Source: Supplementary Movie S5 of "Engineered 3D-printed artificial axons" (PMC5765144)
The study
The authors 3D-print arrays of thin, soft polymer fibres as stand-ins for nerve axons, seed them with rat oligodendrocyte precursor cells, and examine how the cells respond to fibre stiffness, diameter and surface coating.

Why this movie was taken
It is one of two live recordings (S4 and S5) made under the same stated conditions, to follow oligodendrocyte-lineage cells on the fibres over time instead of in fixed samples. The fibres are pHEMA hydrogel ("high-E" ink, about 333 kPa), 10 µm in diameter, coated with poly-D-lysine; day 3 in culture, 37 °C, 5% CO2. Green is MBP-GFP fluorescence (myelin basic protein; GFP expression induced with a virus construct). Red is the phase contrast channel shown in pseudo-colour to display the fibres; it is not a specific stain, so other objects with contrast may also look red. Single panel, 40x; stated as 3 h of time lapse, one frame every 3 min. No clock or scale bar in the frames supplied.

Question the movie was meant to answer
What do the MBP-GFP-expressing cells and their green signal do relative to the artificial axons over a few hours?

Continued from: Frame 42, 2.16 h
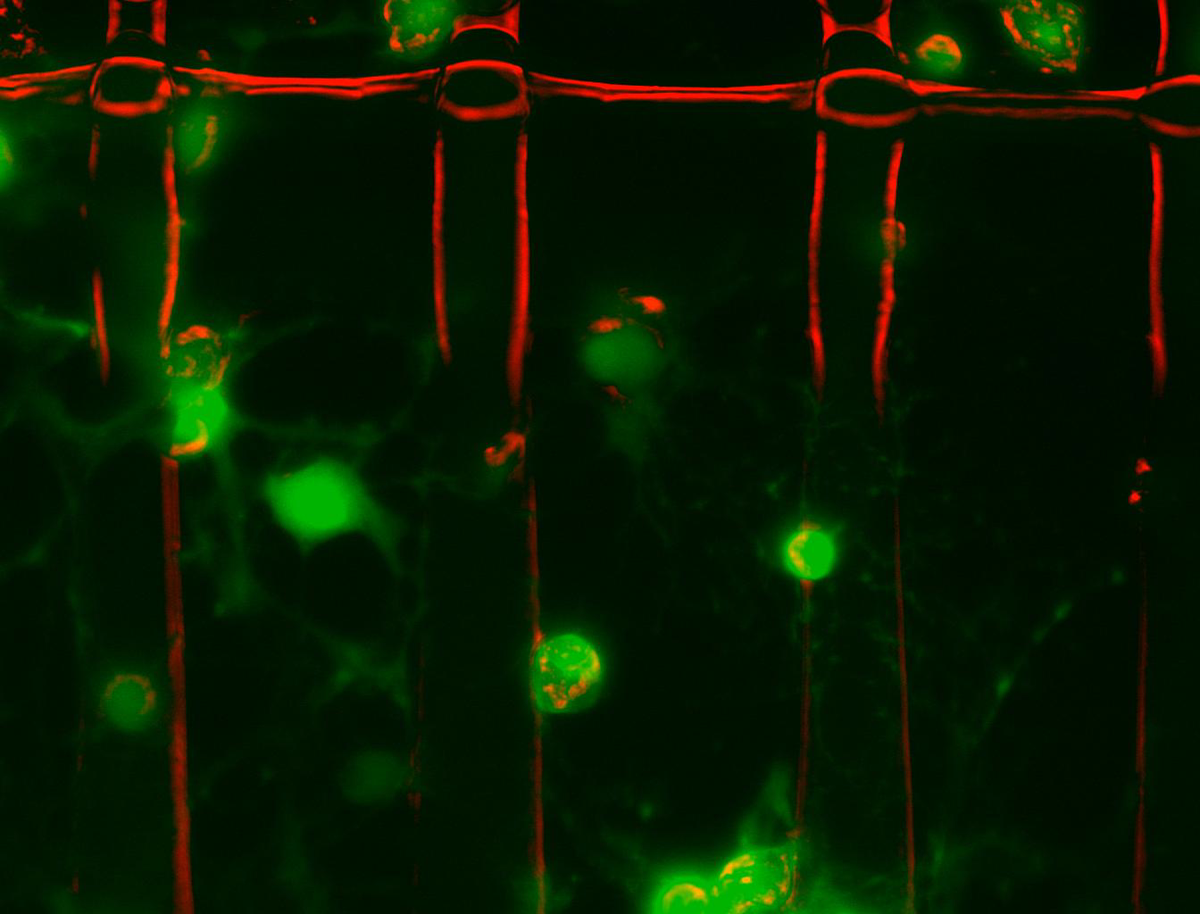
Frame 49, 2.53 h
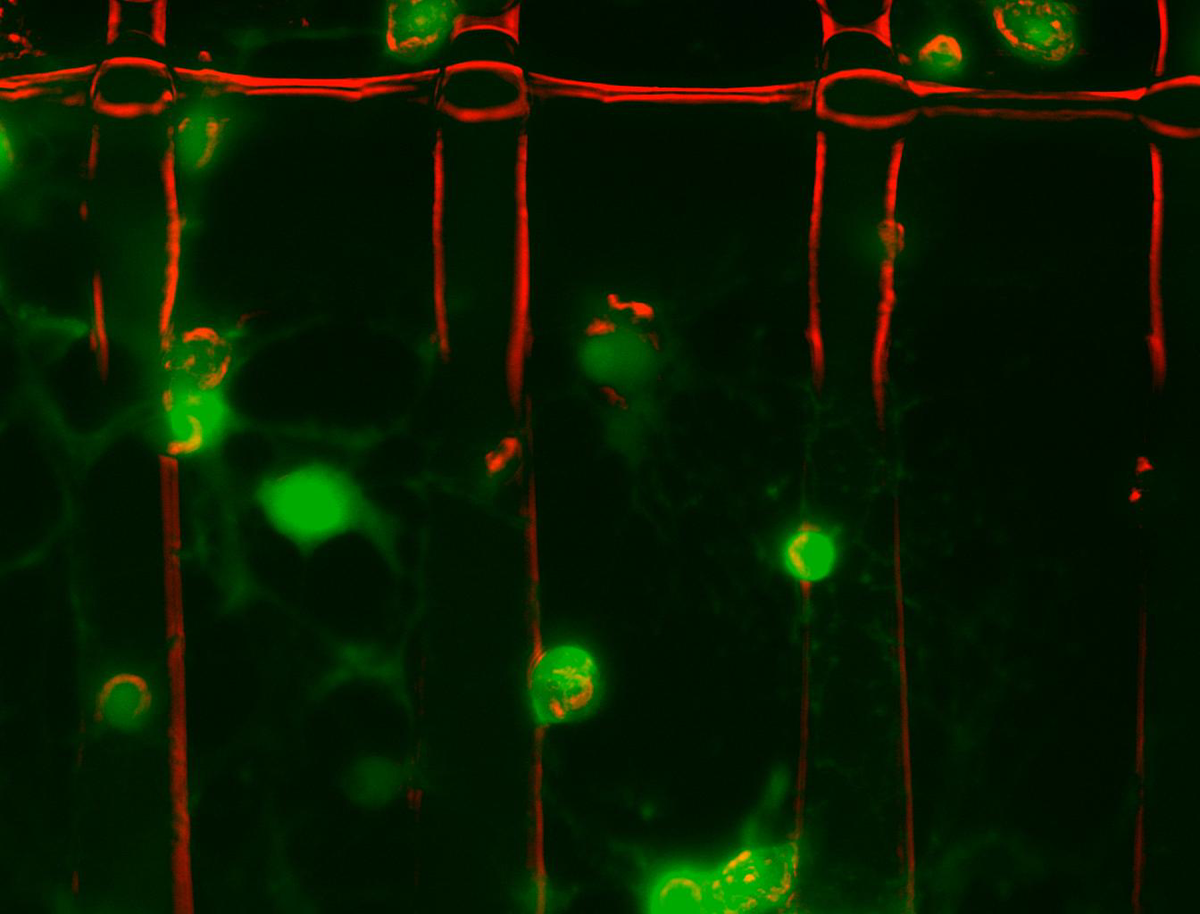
The long GFP-positive process near the rightmost fibre is lost soon after beading: its swellings remain at 2.21 h but are gone by 2.26 h and do not return. A faint branch point near the compact cell and the dim spread signal beside the large lower cell remain, so the loss is confined to the process and is not the collapse of an entire arbor. Fragmentation with GFP leaking out would fit so fast a loss better than orderly withdrawal, although detachment out of focus is possible. The compact cell's soma and the puncta around it stay just as distinct, arguing against a field-wide focus shift.

The rounded cell moves a little over 1 µm along its stationary fibre, and its granules gather on one side, while a GFP-rich cap still overlies paler domains. It is probably slowly rolling or repacking its contents, with its border intact. In the dim cell by the leftmost fibre, granular contrast becomes a smoother crescent.

The hooked body straightens and compacts without advancing, and the polygonal cell's bridges persist. No MBP-GFP sheath extends; the clearest change is process loss.

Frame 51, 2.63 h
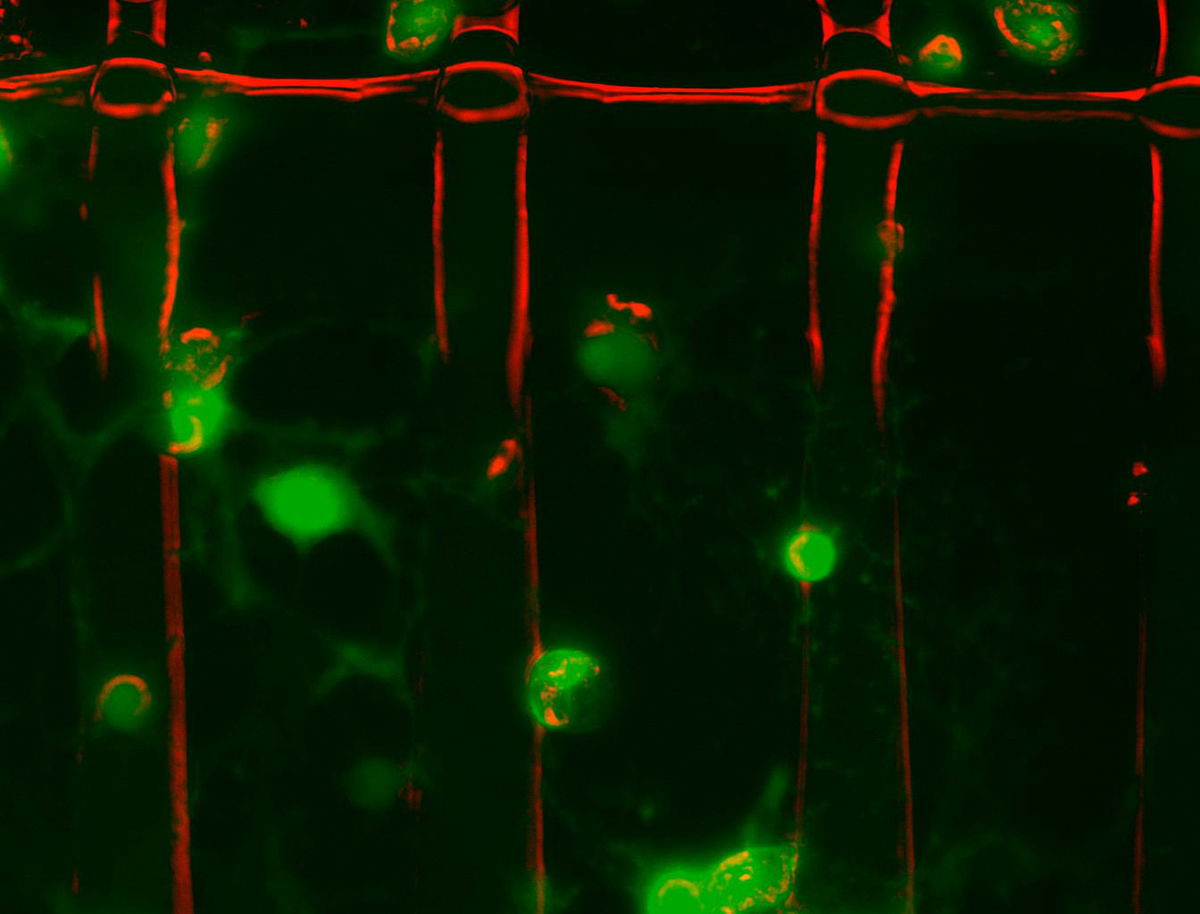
The rounded cell by the middle fibre swells abruptly on its free side. Within one frame, by 2.58 h, a GFP-poor lobe pushes its outline out by about 1.5 µm, with roughly half the earlier GFP signal in that part of the cell, while granules shift toward the fibre. By 2.63 h the outline has already drawn partly back, though the lobe stays dim. A large membrane bleb fits this sudden outward bulge and early recoil; in other cells blebs are driven by hydrostatic pressure from a contractile actomyosin cortex (PMC3989058). Rapid filling of a vacuole, or rolling that exposes one, could look similar, and nothing here reports cortex or fluid. The cell keeps its fibre contact, its GFP-rich cap and a faint but traceable free border, so rupture is not evident.

Neighbouring cells do not change with it, so the event belongs to this cell and not to the field. Above the bright soma at the leftmost fibre, the granular cap persists and the crescent on the free side begins to loosen. The polygonal cell's bridges persist, the lost process does not return, and no MBP-GFP sheath extends.

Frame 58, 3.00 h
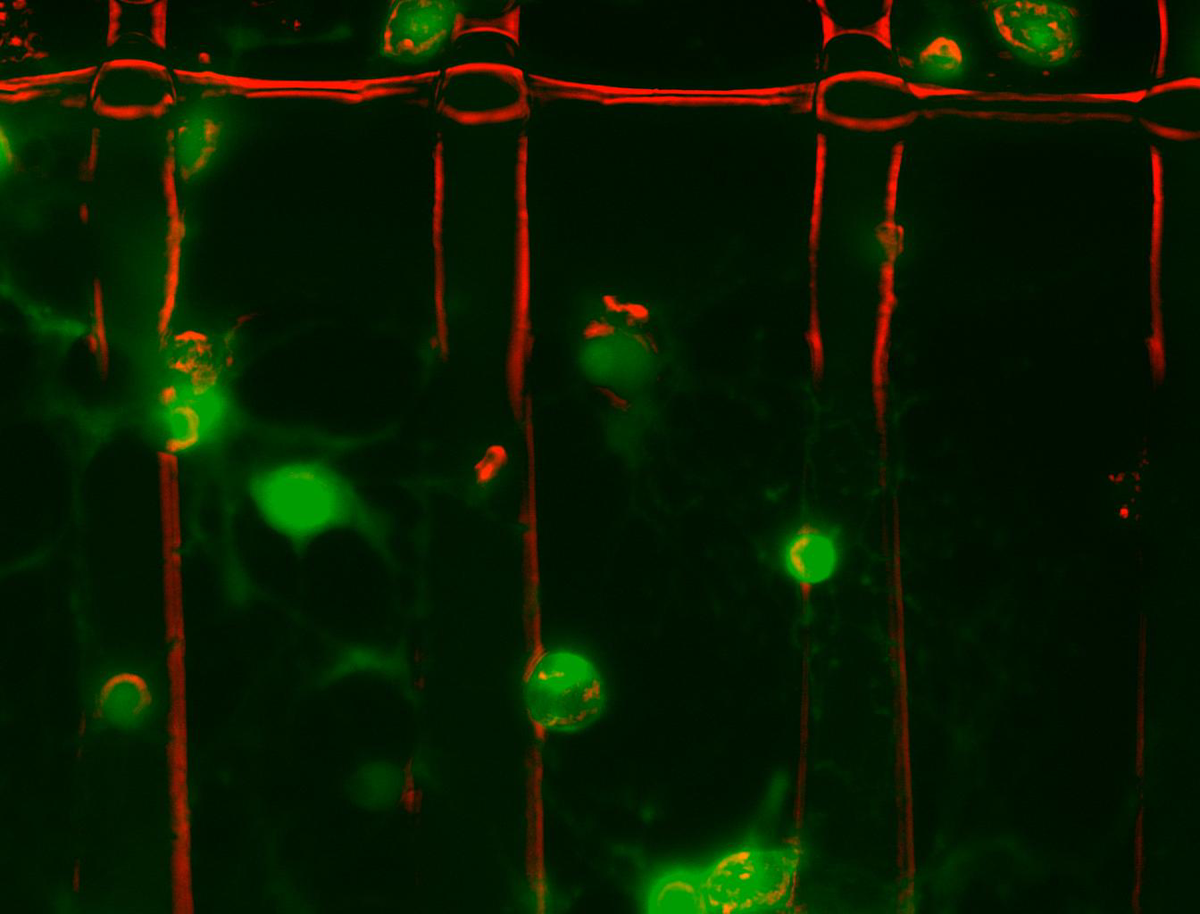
The rounded cell by the middle fibre keeps its membrane boundary. The GFP-poor lobe on its free side largely refills by 2.68 h, and by 3.00 h the cell has a sharply bounded, round profile, with a GFP-rich cap over a paler lower half where granules gather in a band. Recovery of the outline makes rupture unlikely and suits a bleb that was drawn back in, although rolling, or fluid cycling between vacuoles, is still possible. Its contents remain partitioned, so the cell is stressed but closed.

The hooked body, now a compact rod, draws back about 2 µm from the fibre edge, while the polygonal cell's soma shifts less than 1 µm away from it and its faint bridges persist. Tension through the connecting process could explain both. In the bright soma at the leftmost fibre, the granular crescent curls toward a ring, while granules in the body above clump. At the rightmost fibre, the granular cluster scatters within the last frame, which favours loose debris or a fragmenting cell over a migrating one.

Over three hours, the MBP-GFP cells stay mostly anchored and sample, flex and lose processes, without a visible sheath forming. A single plane could still miss thin wraps.

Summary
Oligodendrocyte-lineage cells normally sample axons by extending and retracting processes before wrapping them (PMC7523326). Here the fibres offer shape, compliance and poly-D-lysine adhesion without neuronal signals. MBP-GFP cells start attached and branched (0.00 h), and most somata stay near their fibres. The polygonal cell keeps its bridges but drifts about 2.5 µm from the middle fibre. The hooked body beside its process, possibly a process ending or debris, aligns with the fibre by 0.47 h, then curls and compacts without advancing.

Elsewhere, extensions regress. The strand along the fibre below the rounded cell shortens by about 0.7 h. The compact cell's soma shrinks and rounds while its branch across the fibre thins, leaving mostly puncta by 1.32 h. The large lower cell loses fibre-side extensions, keeps one short process, and ends as two rounded lobes. The long process near the rightmost fibre beads at its tip by 1.9 h, throughout by 2.16 h, and is gone by 2.26 h. The rounded, vacuolated cell repeatedly reorganises, bulges a GFP-poor lobe at 2.58 h, then recovers its outline, having shifted about 3 µm along its fibre.

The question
The movie answers this partly. MBP-GFP cells mainly hold their positions, flex locally and, in several cases, round up and lose processes. No GFP signal visibly lengthens along a fibre into a sheath. Frames at 0.00 and 0.47 h show persistent attachment with local remodelling; 1.32 and 2.26 h show the loss of branches. In the companion recording S4, under the same stated conditions, GFP-positive membrane runs along a fibre and a process extends between fibres and persists, so regression is not the only outcome. The movie cannot exclude wrapping: one plane misses thin or out-of-focus layers, and three hours is short, since wrapping on later artificial axons was scored after 7 or 14 days (PMC11759361). Somata are clipped and display contrast changes, so brightness cannot report how much MBP-GFP is made. GFP reports expression, not compact myelin, and without a neutral-surface control, these responses cannot be attributed to the fibres.

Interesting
1. A process beads from its tip, then along its length, and vanishes within about six minutes of that. Local swelling or calcium-driven cytoskeletal failure could cause this; tension or detachment are alternatives. I am confident of the sequence, but not the cause. Calcium imaging with a membrane dye and z-stacks would test it.

2. A cell's vacuole-like spaces fade into paler domains but do not fully disappear, and one side bulges out by about 1.5 µm and recovers within minutes. Blebbing or fluid moving between vacuoles could cause this, though rolling could mimic it. My confidence is high that its contents reorganise, low on mechanism. Fluid-phase dextran, membrane and cortex markers and osmotic challenge in 3D would help.

3. Neighbouring cells differ: the compact and lower cells round while the polygonal cell keeps its bridges. This could reflect unequal maturity, adhesion, viral load or light sensitivity; blue light acting with culture medium alters cultured neurons (PMC6946540). I am fairly sure of the contrast, unsure of the cause. Stage markers, death reporters, uninfected and GFP-only controls, and varied light doses would separate these.

